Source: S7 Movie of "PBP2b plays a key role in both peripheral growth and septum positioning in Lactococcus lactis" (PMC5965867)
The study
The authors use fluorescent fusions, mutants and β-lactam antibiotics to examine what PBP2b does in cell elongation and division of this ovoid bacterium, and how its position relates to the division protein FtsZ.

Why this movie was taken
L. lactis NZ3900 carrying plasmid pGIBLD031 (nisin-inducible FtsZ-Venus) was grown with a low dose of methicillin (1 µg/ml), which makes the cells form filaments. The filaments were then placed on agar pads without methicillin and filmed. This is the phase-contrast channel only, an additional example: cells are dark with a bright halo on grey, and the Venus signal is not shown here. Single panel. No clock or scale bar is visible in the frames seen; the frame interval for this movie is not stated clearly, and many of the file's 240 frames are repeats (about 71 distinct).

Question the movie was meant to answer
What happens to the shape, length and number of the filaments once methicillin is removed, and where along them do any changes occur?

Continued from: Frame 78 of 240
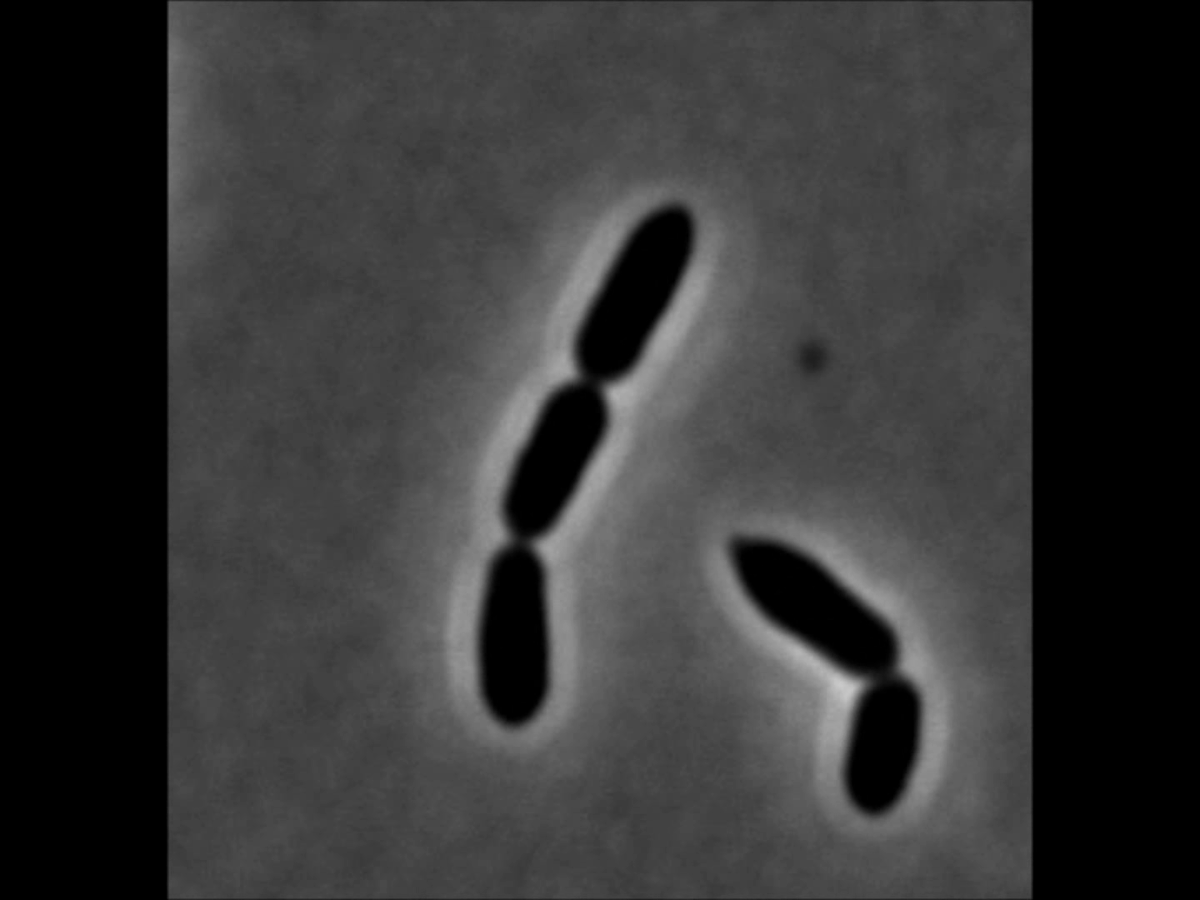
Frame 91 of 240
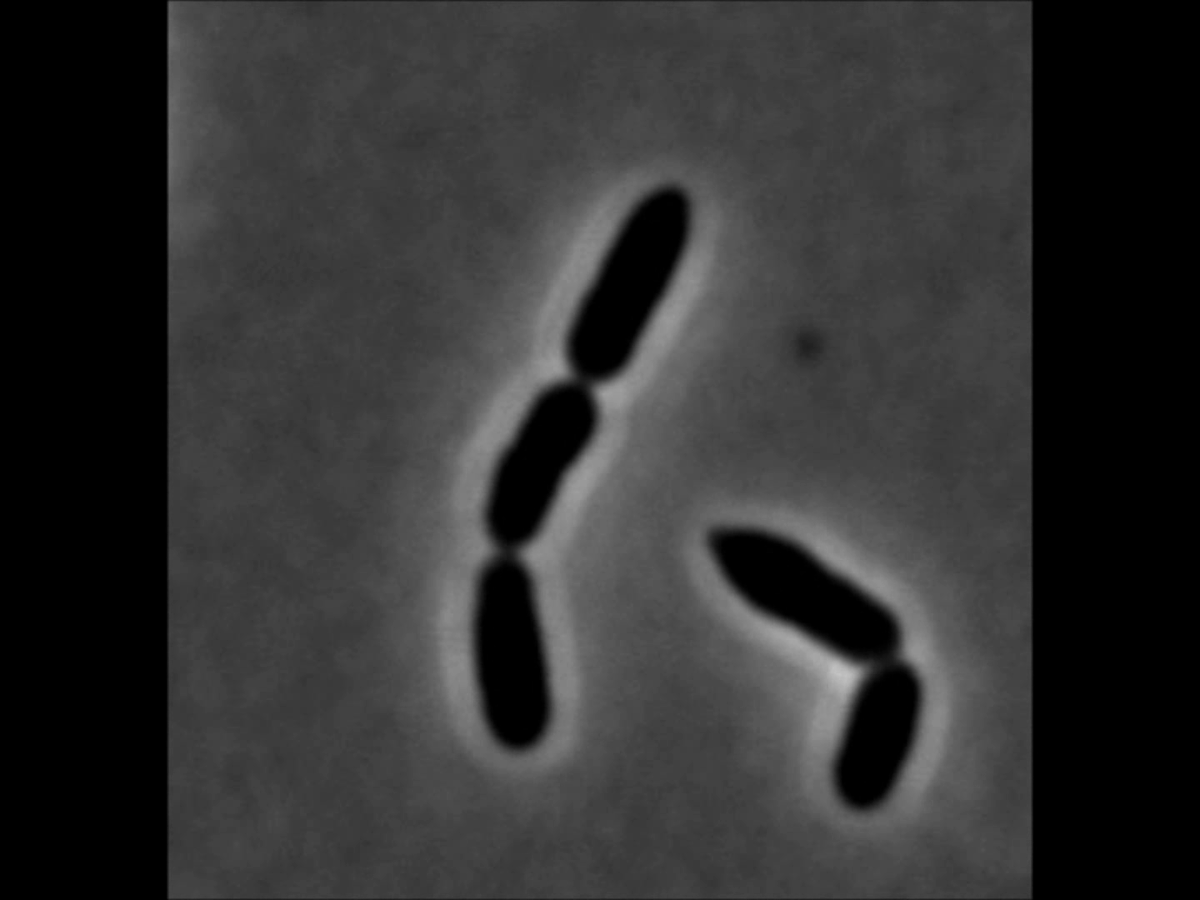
A new round of division is probably starting in two of the five compartments, before any earlier daughters have come apart. The longer daughter of the bent pair now has shallow indentations on both sides near its middle. The middle cell of the three-cell chain has a dent near mid-length, clearer on one side. The bent pair's first constriction also began on one side, so this dent is probably an early division site, though uneven wall growth could still produce it. The likely sites are the longest compartment and one of the shorter ones, so length alone does not set the order; recovery of the division machinery at each site may matter too.

All five compartments lengthened by roughly 6–10% with little change in width, so side-wall synthesis continues. The thin links persist but bend: the pair folds about 10° further and the chain kinks more beside its middle cell. The daughters are thus still attached while growth turns them against the agar.

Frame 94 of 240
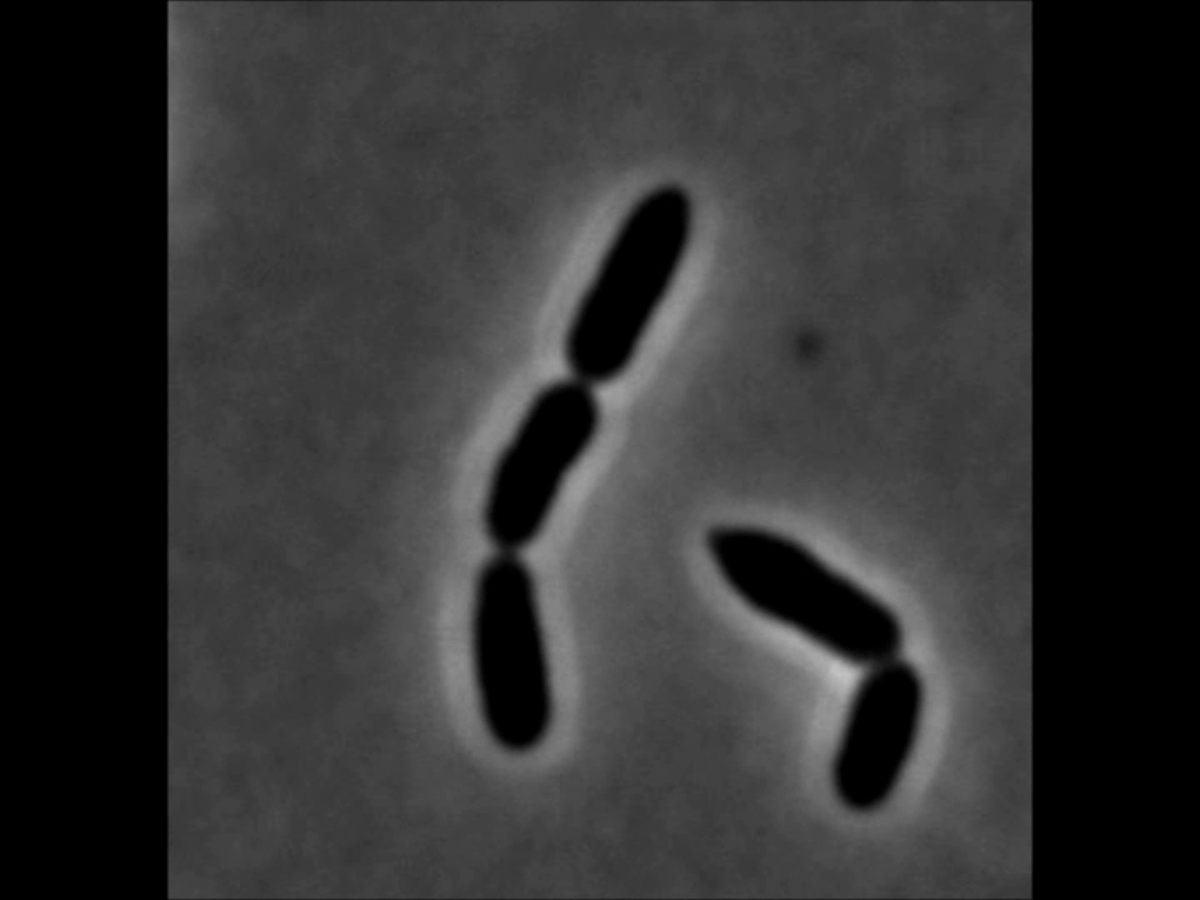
None of the five compartments has visibly grown, constricted further or separated. The shallow indentations in the longer daughter of the bent pair and the dent in the middle cell of the chain are no deeper, and the thin links and the angles at them are unchanged. Every compartment was lengthening up to the previous note, so a simultaneous halt in both chains is unlikely. These frames are more probably repeats of one exposure, and they give no evidence of a pause in wall synthesis or of slow septation.

The two candidate sites therefore remain unconfirmed: progressive narrowing on both sides would support renewed septal synthesis, whereas a dent that stays shallow while the cell lengthens would favour uneven side-wall growth. All compartments keep their dense cytoplasm, with no sign of lysis at the links.

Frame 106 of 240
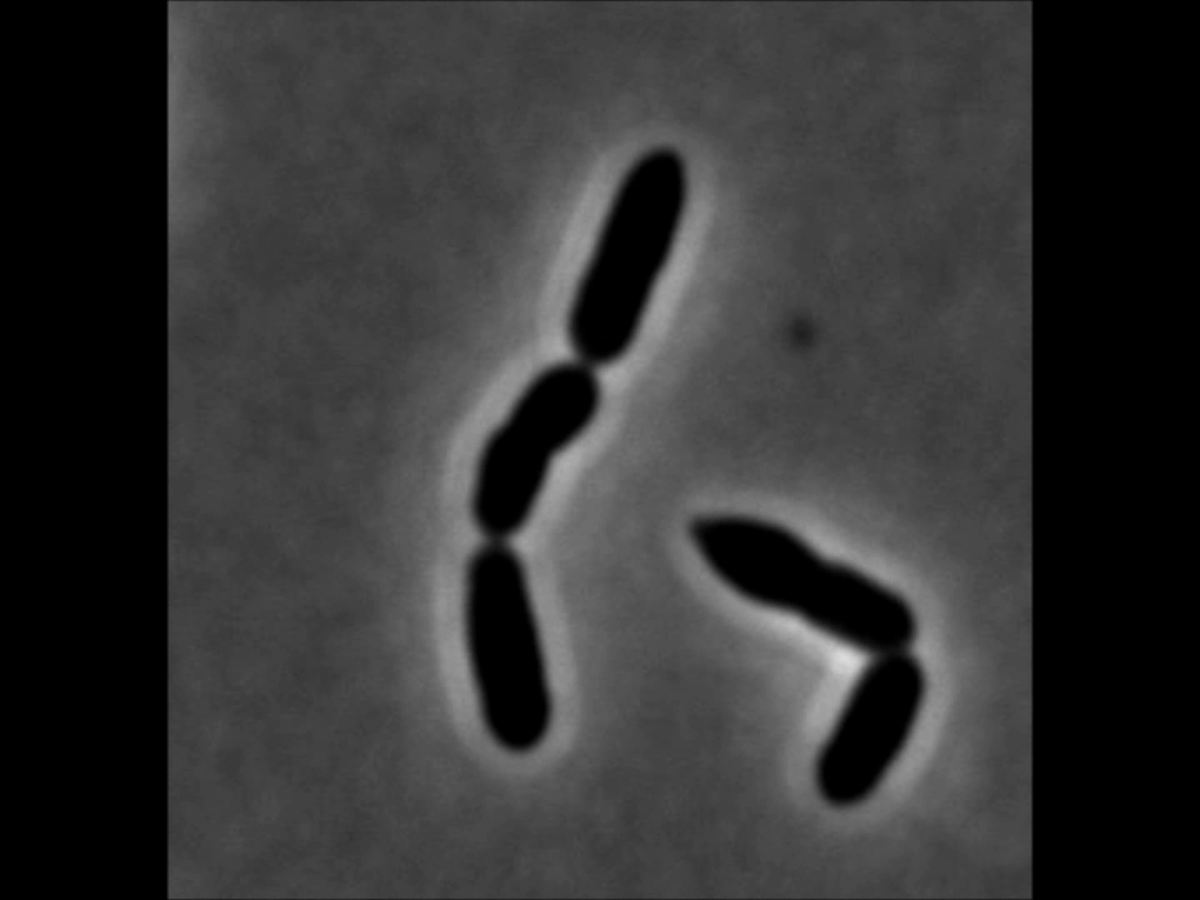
A second round of division is now clear in two of the five compartments, while every earlier daughter is still attached. The dent in the chain's middle cell has become a notch on both sides near mid-length, with the cell kinking there. The longer daughter of the bent pair also has a definite notch on each side, leaving a dark neck about three-quarters of the cell's width. Deepening on both sides favours renewed septal synthesis, probably by PBP2x, over uneven side-wall growth. The end cell of the chain next to this middle cell may have a faint one-sided dent, too slight to call.

Elongation continues at similar width: most compartments gained about 5–8%, and the dividing longer daughter about 12%, perhaps because peripheral synthesis at its active site adds to the length. Its tapered free pole has kept its shape, consistent with old polar wall being largely inert. The bent pair folds roughly another 10° at its link, so the daughters still pivot on unsplit or partly split wall.

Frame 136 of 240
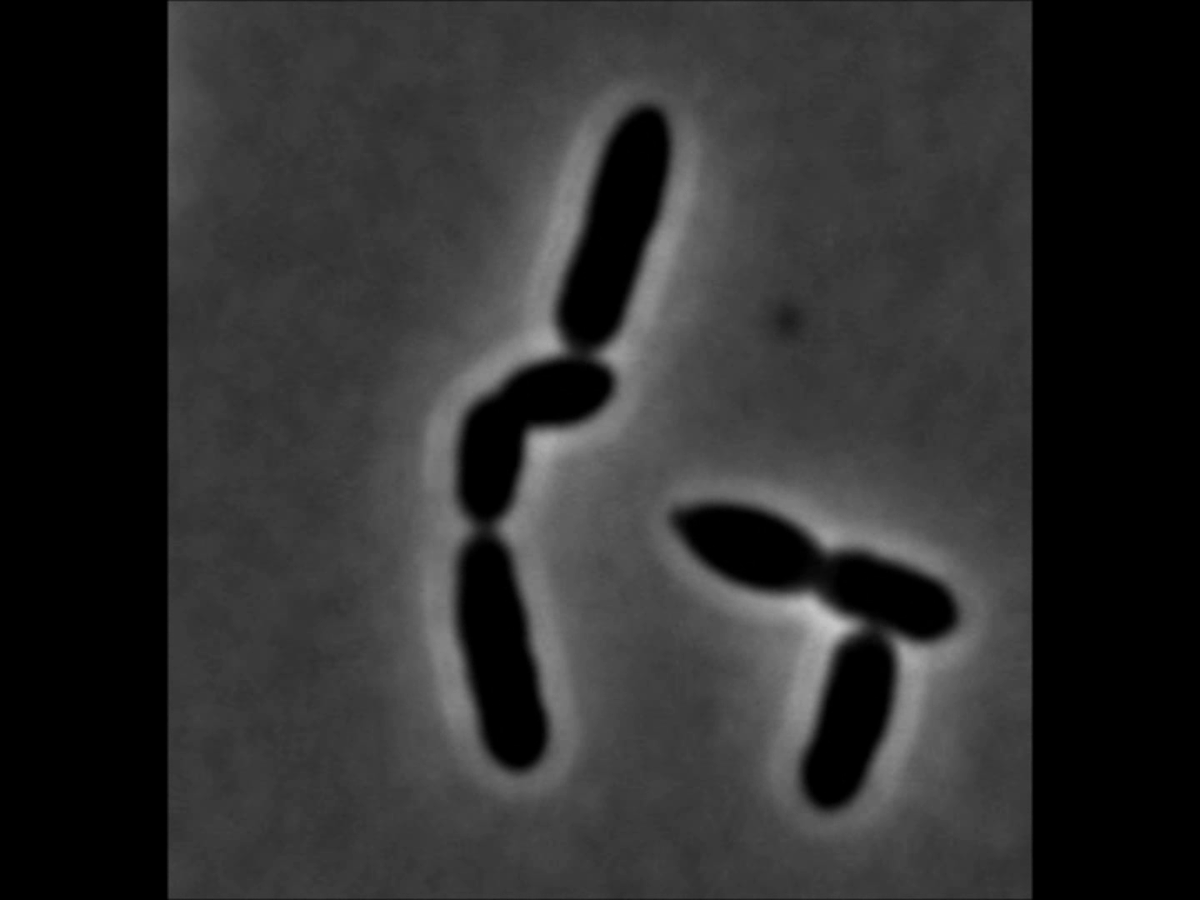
The longer daughter of the bent pair has almost completed its second-round division. Its broad neck has shrunk to a thin, paler link, so septal synthesis has probably closed or nearly closed the cross-wall, making six compartments, with the chain's middle cell still dividing into a seventh. That middle cell has a deep notch on its inner side and only a shallow one outside. Its halves now bend by about 70–80°, yet the neck remains dark and broad.

The first daughters may now be separating. In the bent pair, the shorter cell touches its neighbour's flank, about a cell width from that neighbour's pole, without folding further. The link has therefore probably split, letting growth slide the cells past each other, though an off-centre remnant could still hold them. The middle cell's upper pole also protrudes beside its neighbour.

The chain's undivided end cells lengthened by about 13–15% at similar width, showing that elongation continues. Their faint mid-length marks are too slight to call division sites.

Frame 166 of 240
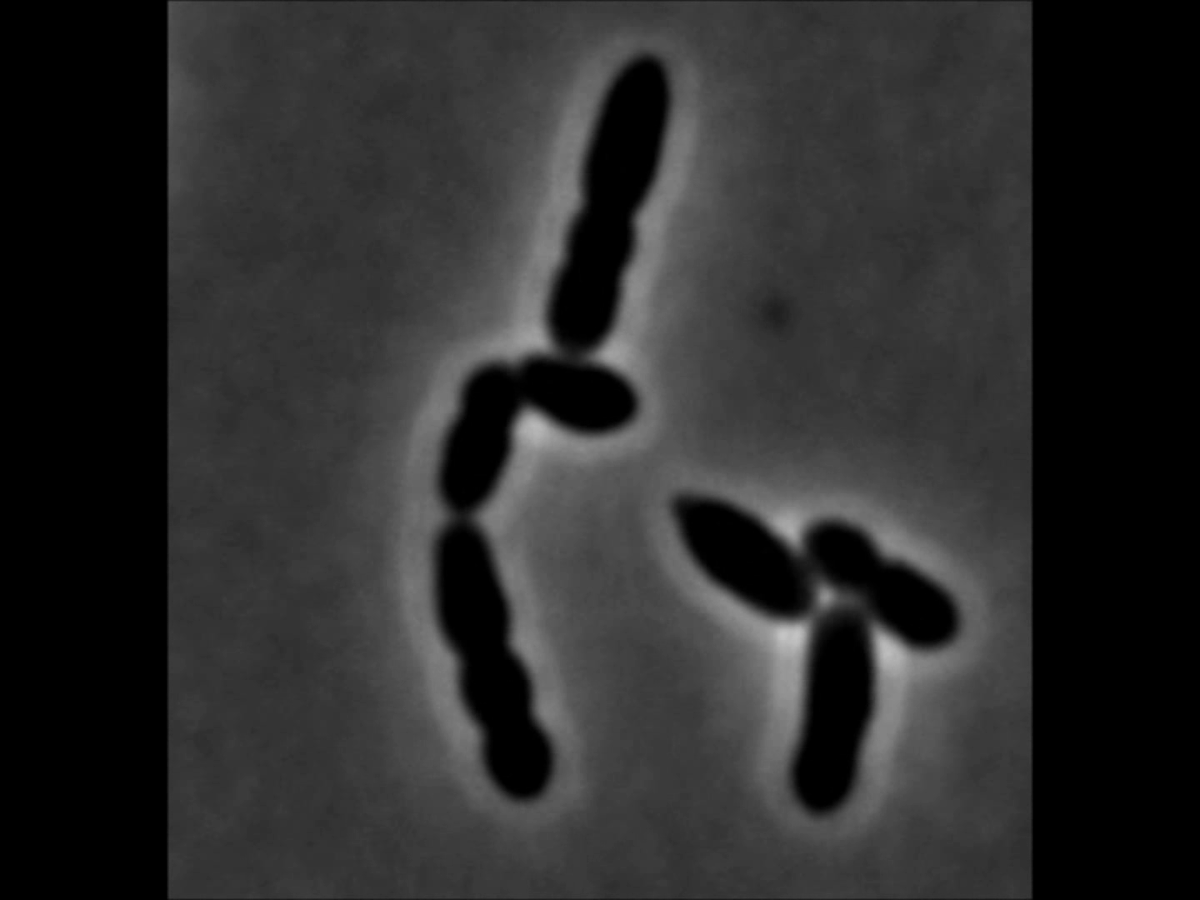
The two long end cells of the chain, which had elongated without clear notches since the first divisions, are now each dividing at two sites at once. Their faint marks have become paired notches, one nearer mid-length and one closer to an end, outlining three unequal segments. This is the clearest evidence here that a long cell can run several septation sites in parallel rather than only one at mid-cell. In the paired fluorescence recording each end cell carried two bright FtsZ-Venus bands before the notches deepened, spaced as the notches now are, so each site had its own ring. Both cells also lengthened by about 20%, so elongation continues.

The chain's middle cell has closed or nearly closed its division, making seven compartments, and its halves fold to just over 90°. The half next to the lower end cell already has a fresh off-centre notch near that junction between the halves. In the bent group, the tapered cell has abruptly swung off its sister's pole and slid beside it, so hydrolases have probably split most or all of their link. That sister is already pinched to about half its width. The group's first-cut daughter has slid along the same flank, supporting its earlier release. The tapered cell has grown least, and its old pole remains pointed.

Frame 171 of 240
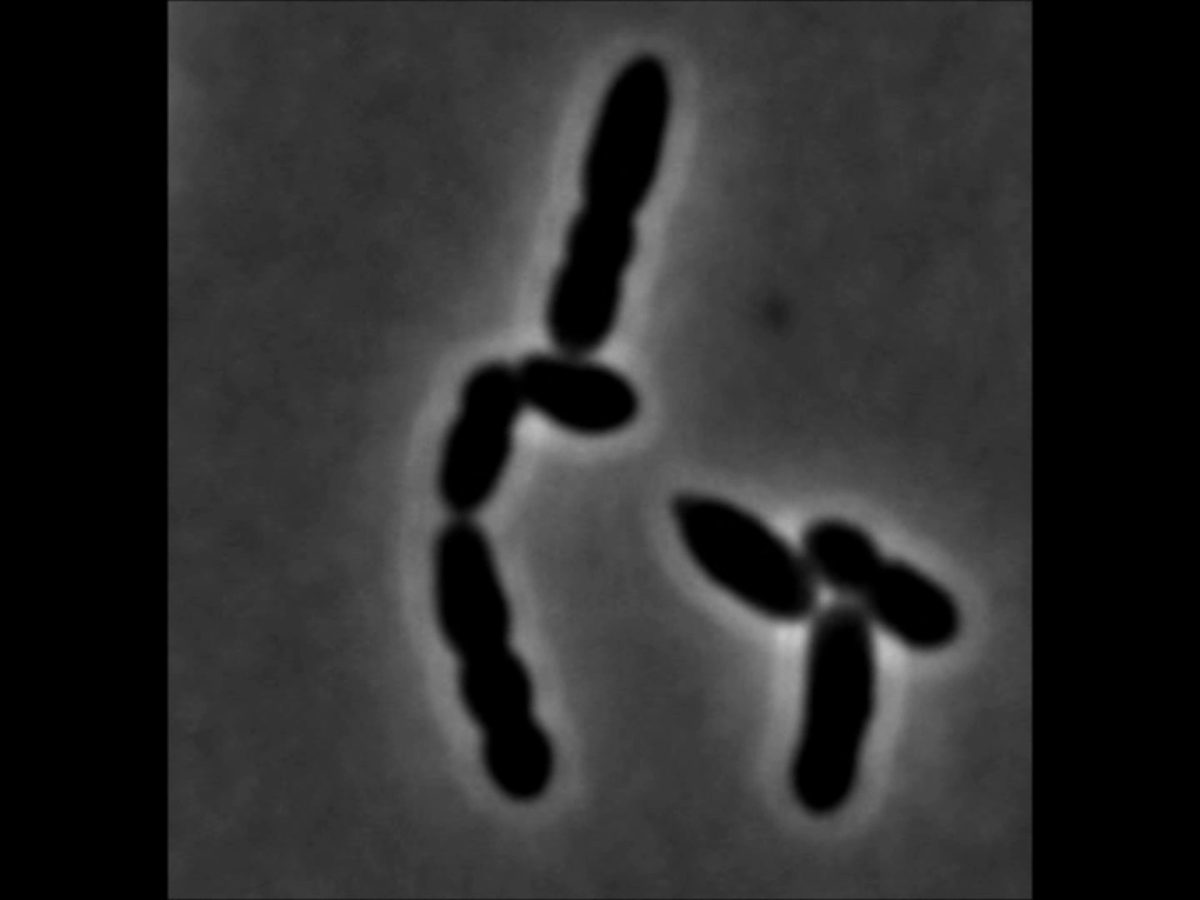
None of the seven compartments has visibly grown, constricted or moved. The paired notches in the chain's two end cells are no deeper, the pinched sister in the bent group keeps its neck at about half its width, and the tapered cell and first-cut daughter have slid no further along it. Growth was brisk up to the previous note, and septation would not stop at so many independent sites together, so these frames are most likely repeats of one exposure. They give no evidence of a pause.

The still state does show that division remains unsynchronised. The tapered cell has no clear constriction while its sister is already well into one, although the two arose from the same septum. The first-cut daughter has only a shallow indentation toward its free end, which could be an early site or uneven wall growth. Every compartment keeps its dense cytoplasm, so the recent separations have caused no visible lysis.

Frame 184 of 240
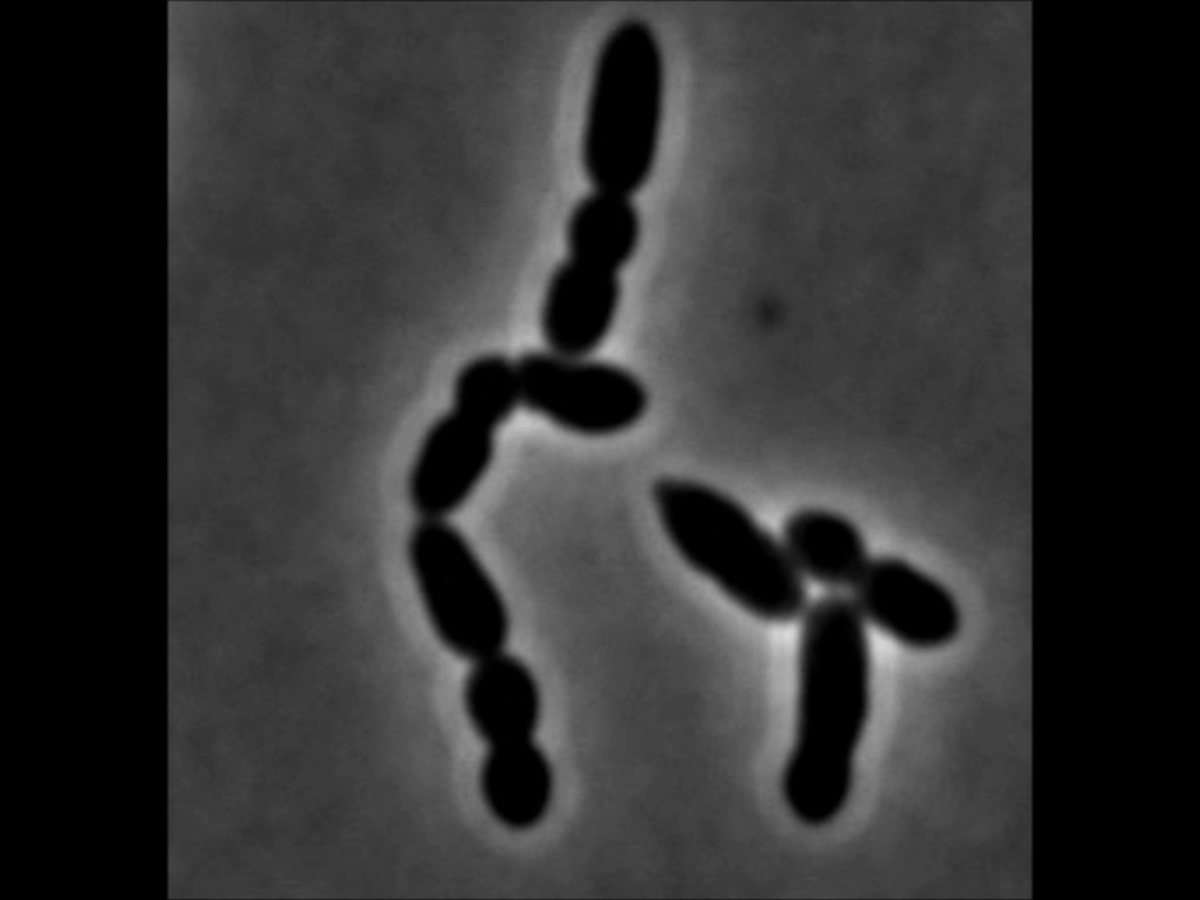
The filaments are now being cut down toward the normal ovoid shape, with three more divisions closed or nearly closed, making ten compartments. In both end cells of the chain, the site nearer mid-length has shrunk to a thin link, while the one closer to the end is deeper but still a dark, broad neck. The paired sites thus run in parallel but not in step. Both had an FtsZ-Venus band in the paired fluorescence recording, so ring assembly alone does not set the order; probably their rings matured, or regained active septal enzyme, at different times. In the bent group, the pinched sister has also nearly closed its neck. Several of the shortest segments are now only about 1.3–1.6 times as long as wide.

Division is spreading to the slower cells. The off-centre notch in one half of the chain's middle cell has deepened and the cell kinks there, the first-cut daughter has a two-sided notch toward its free end, and the tapered cell shows shallow indentations near mid-length. That tapered cell keeps its pointed old pole yet has lengthened by about 7%, and the end cells by about a tenth, so elongation continues with septation.

